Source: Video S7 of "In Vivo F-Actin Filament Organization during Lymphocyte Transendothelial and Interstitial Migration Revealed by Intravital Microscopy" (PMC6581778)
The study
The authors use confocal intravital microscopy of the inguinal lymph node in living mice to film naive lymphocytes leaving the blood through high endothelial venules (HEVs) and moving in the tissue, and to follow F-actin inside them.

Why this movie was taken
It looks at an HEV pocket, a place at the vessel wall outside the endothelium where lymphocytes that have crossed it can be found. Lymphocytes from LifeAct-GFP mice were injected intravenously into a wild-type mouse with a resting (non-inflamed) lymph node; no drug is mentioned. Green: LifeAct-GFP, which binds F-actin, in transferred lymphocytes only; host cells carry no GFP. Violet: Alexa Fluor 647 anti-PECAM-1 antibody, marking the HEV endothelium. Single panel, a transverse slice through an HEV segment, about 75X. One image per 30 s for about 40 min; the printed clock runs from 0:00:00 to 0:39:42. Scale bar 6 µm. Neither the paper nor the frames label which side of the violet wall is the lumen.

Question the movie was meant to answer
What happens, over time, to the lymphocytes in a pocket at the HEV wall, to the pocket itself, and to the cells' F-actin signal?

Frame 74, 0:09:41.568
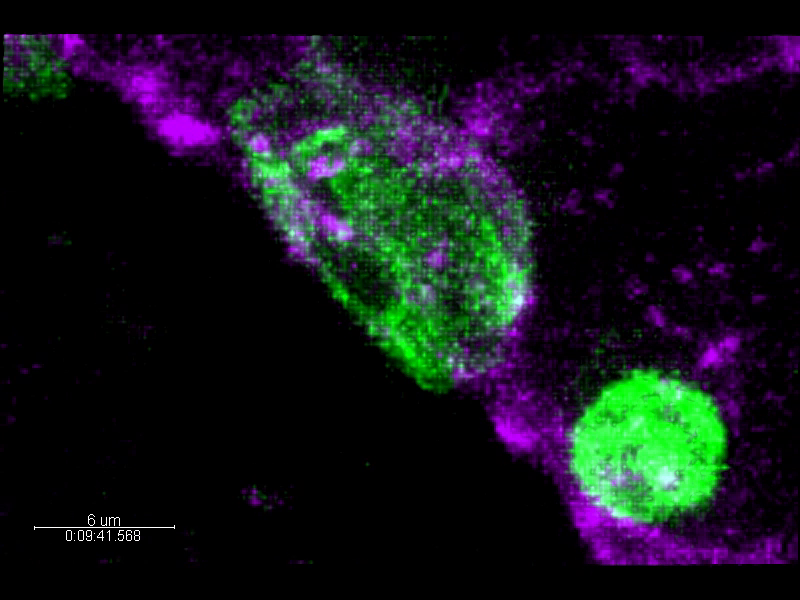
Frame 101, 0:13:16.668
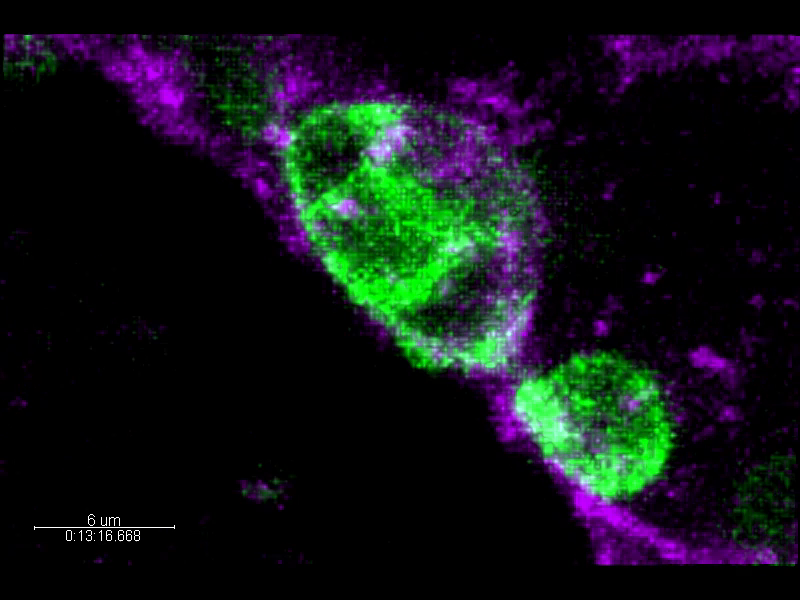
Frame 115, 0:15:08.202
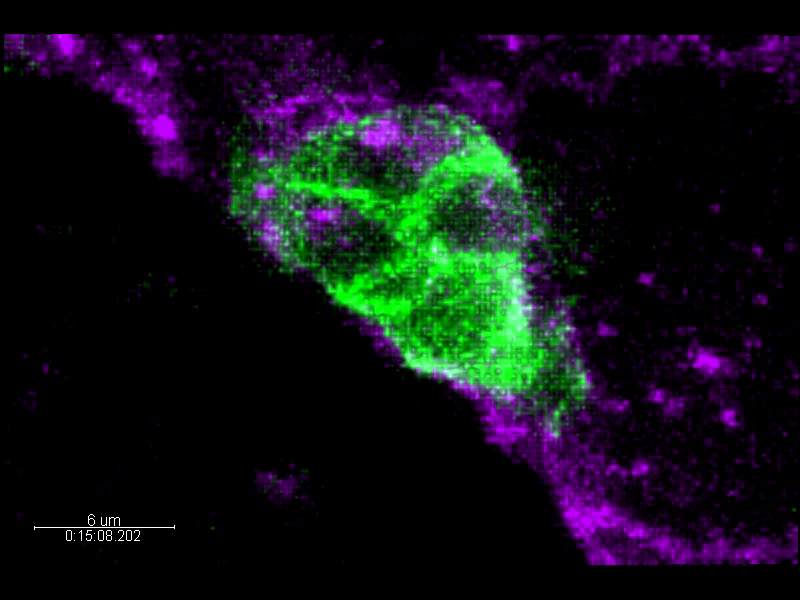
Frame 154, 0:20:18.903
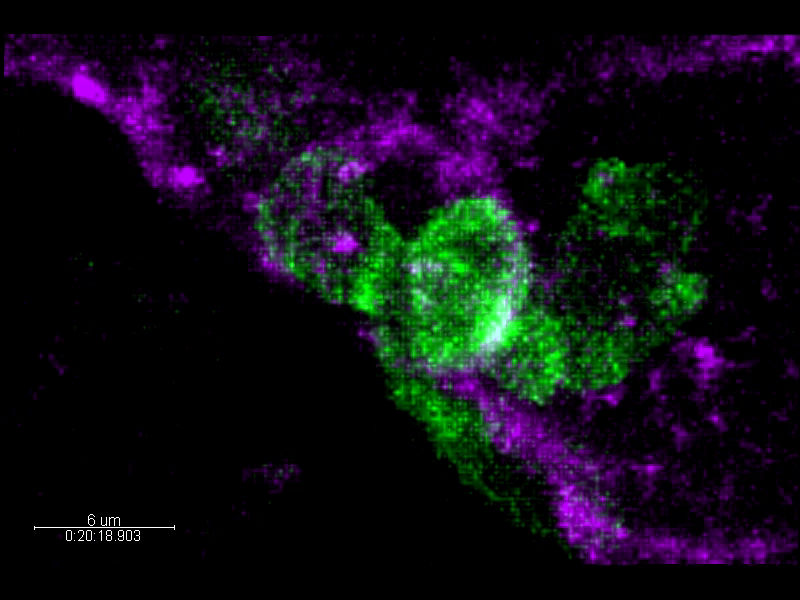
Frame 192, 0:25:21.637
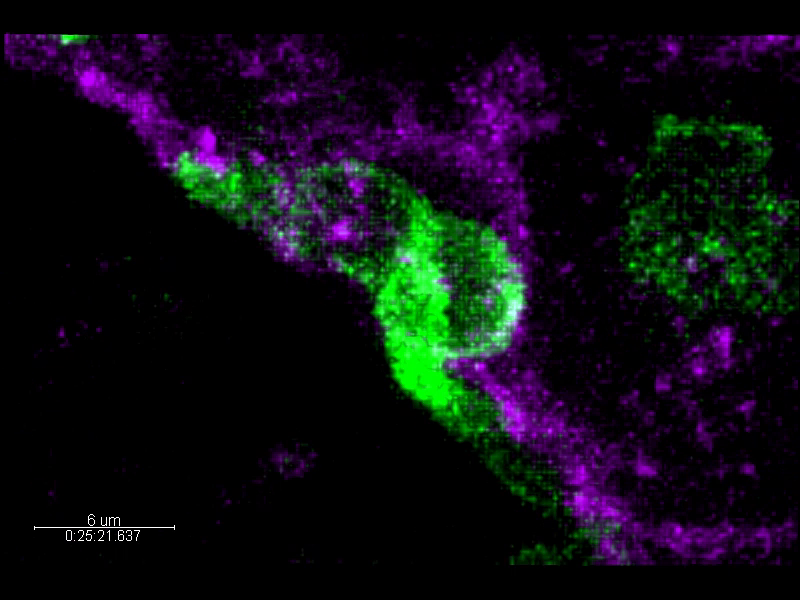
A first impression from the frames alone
A cell covered by PECAM-1 may go back to the blood side when its cover fades. Frames: at about 15:48-17:00 a dim-rimmed lymphocyte lies in the side compartment under a PECAM-1 outline. Its cover then fades. At 18:03 a large dim profile without outer PECAM-1 spreads from the same place into the presumed lumen. By 19:15 the compartment is flat, and a dim cell of similar brightness lies free on the blood side. The notes left the covered cell's fate unresolved. Inference: the same cell may have re-emerged through the endothelium, so the pocket could exchange cells in both directions. A new luminal cell passing while the covered cell left the slice would look similar; at 18:03 two overlapping outlines are possible.

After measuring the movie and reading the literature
Covered lymphocyte's possible return to blood: unresolved
In one event in one movie, a white blood cell under the lining of a lymph-node vessel seems to bulge back toward the blood as its covering disappears, but a single image slice cannot tell this from one cell leaving while another arrives.

The decisive tests cannot be run: the file is one slice, without neighbouring planes, lumen dye or tagged cells. What follows is one event in one movie (0 of 3 other movies could test it).

A lymphocyte that has crossed the wall of a high endothelial venule is expected to wait under the endothelium and then enter the tissue. The first reader suggested that one went back to the blood side. The pixels support the sequence in part, not the identity of the cell.

The event rests on six true images about 36 s apart; drift is small. An uncovered cell sits at the side compartment at frame 110. At 119-128 a profile there has a distinct PECAM-1 outline, 90-137 grey levels against isolated peaks up to 46 for the uncovered cell. At 133 the outline is diffuse. At 137, where the reader saw no cover, a thinned line is still present (78). It runs through the green profile, with a small bright inner lobe beneath it and a larger dim outer lobe beyond; they merge at a bright, PECAM-poor lower end. By 142 the inner lobe is gone, the wall is flat, and a dim cell lies on the presumed lumen side.

If one cell is squeezing back, green should grow outward from the compartment and the inner lobe should empty. That is seen over three images, although steps of this size are common in this movie (32 of 66). The shape resembles the hourglass reported for forward crossing. If there are two cells, the outer lobe should already be nearly whole while the inner lobe remains. That is also seen: 1062k at 137 against 1123-1326k later, and 2.0M for both lobes. Neither sum is decisive, since the signal changed 1.8-fold while the cell stayed covered. A profile that appears outside the wall at the same time joins the main pocket.

I favour two cells narrowly (about 50%), because the PECAM-1 line separates the lobes and return is not the expected direction. True return stands at about 35%, aborted entry at 10%, a geometry error at 5%. Cause and mechanism are untested.

The source paper describes pocket filling and exit, and its Fig 4E stills skip this interval. Work on the same wall describes entry and sideways crawling; the nearest known case is reverse crossing by neutrophils. Searches found no report for naive lymphocytes at HEVs. The original z-stack from 15:00 to 19:15 would settle it.

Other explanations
1. One cell re-emerging through the endothelium (the first reader's idea), about 35%. FOR: stepwise outward growth, lobes joined at a bright PECAM-poor place, inner lobe gone as the outer becomes a free cell; the source paper describes an hourglass shape with mid-cell LifeAct in forward crossing. AGAINST: excess area and summed signal at 137, a PECAM-1 line between the lobes, an inner rim. The excess is weak evidence, because the sum changed 1.8-fold while the cell was covered.

2. Aborted entry from a shallow endothelial cup, so the cell never fully crossed, about 10%. FOR: an uncovered luminal cell sat at this site at frame 110, and a PECAM-1-covered piece appears at 115; cover lasts only about 2 min. AGAINST: depth and closure of the cup cannot be seen.

3. Covered cell crossed outward to the tissue side with a coincident luminal arrival (sub-case of two cells). FOR: green appears outside the wall at 142-146. AGAINST: that profile is connected to the base of the main pocket, whose tip already protrudes at 137.

4. Wrong lumen side or overlapping z-planes, about 5%. The upper-right side is bounded by PECAM-1 walls and carries PECAM-1 specks; Fig 4E says the pocket lies outside the HEV. There is no plasma dye.

Drift and repeated frames do not explain it. Bleaching is unlikely: mean green was 19-20 at frames 128-142.

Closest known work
Nearest opened: PMC4504024 (passages): abluminal-to-luminal migration of neutrophils through mouse cremaster venules. Same direction of movement; different cell, vessel and inflamed setting. What would be left as new, if real: one naive lymphocyte at a resting HEV.
PMC6581778 (opened): source; same pocket, describes filling and exit only.
PMC9715433 (passages): intravital imaging of T and B cells crossing the HEV endothelium, crawling 50-350 um in the perivascular channel, and leaving through FRC hot spots. Same place and cells; only lumen-to-tissue passage in the passages retrieved. Its sideways crawling supports the rival that the covered cell left along the wall.
PMC8487881 (passages): review; HEV pockets as waiting areas before entry to the parenchyma, and tumour cells reported to exit through lymph-node vessels. No naive-lymphocyte return in the passages retrieved.
No paper showing naive lymphocytes returning from an HEV pocket to blood came up in searches 22-24, 29-31, 33, 34 and 39, which cover titles and abstracts of open papers only.

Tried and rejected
Matching by brightness: summed LifeAct varied 1.8-fold while the cell stayed covered, so it cannot identify a cell. Automatic masks at 142, 151 and 160 broke the dim cell into pieces; a lower threshold with closing was used instead, on hand-drawn polygons. Counting new luminal area per step as a null for sudden arrivals failed: 32 of 66 steps reach 15 um2 or more through ordinary crawling and arrivals, and frames 133 and 137 (22.2 and 20.5 um2) are not unusual. This goes against treating the growth as exceptional. The faint haze beside the main pocket as source of the new cell: 1.4-5.3 from frame 83 to 133, so it neither proves nor excludes a cell in the next plane. The earlier covered cell as a repeat: exit hidden.

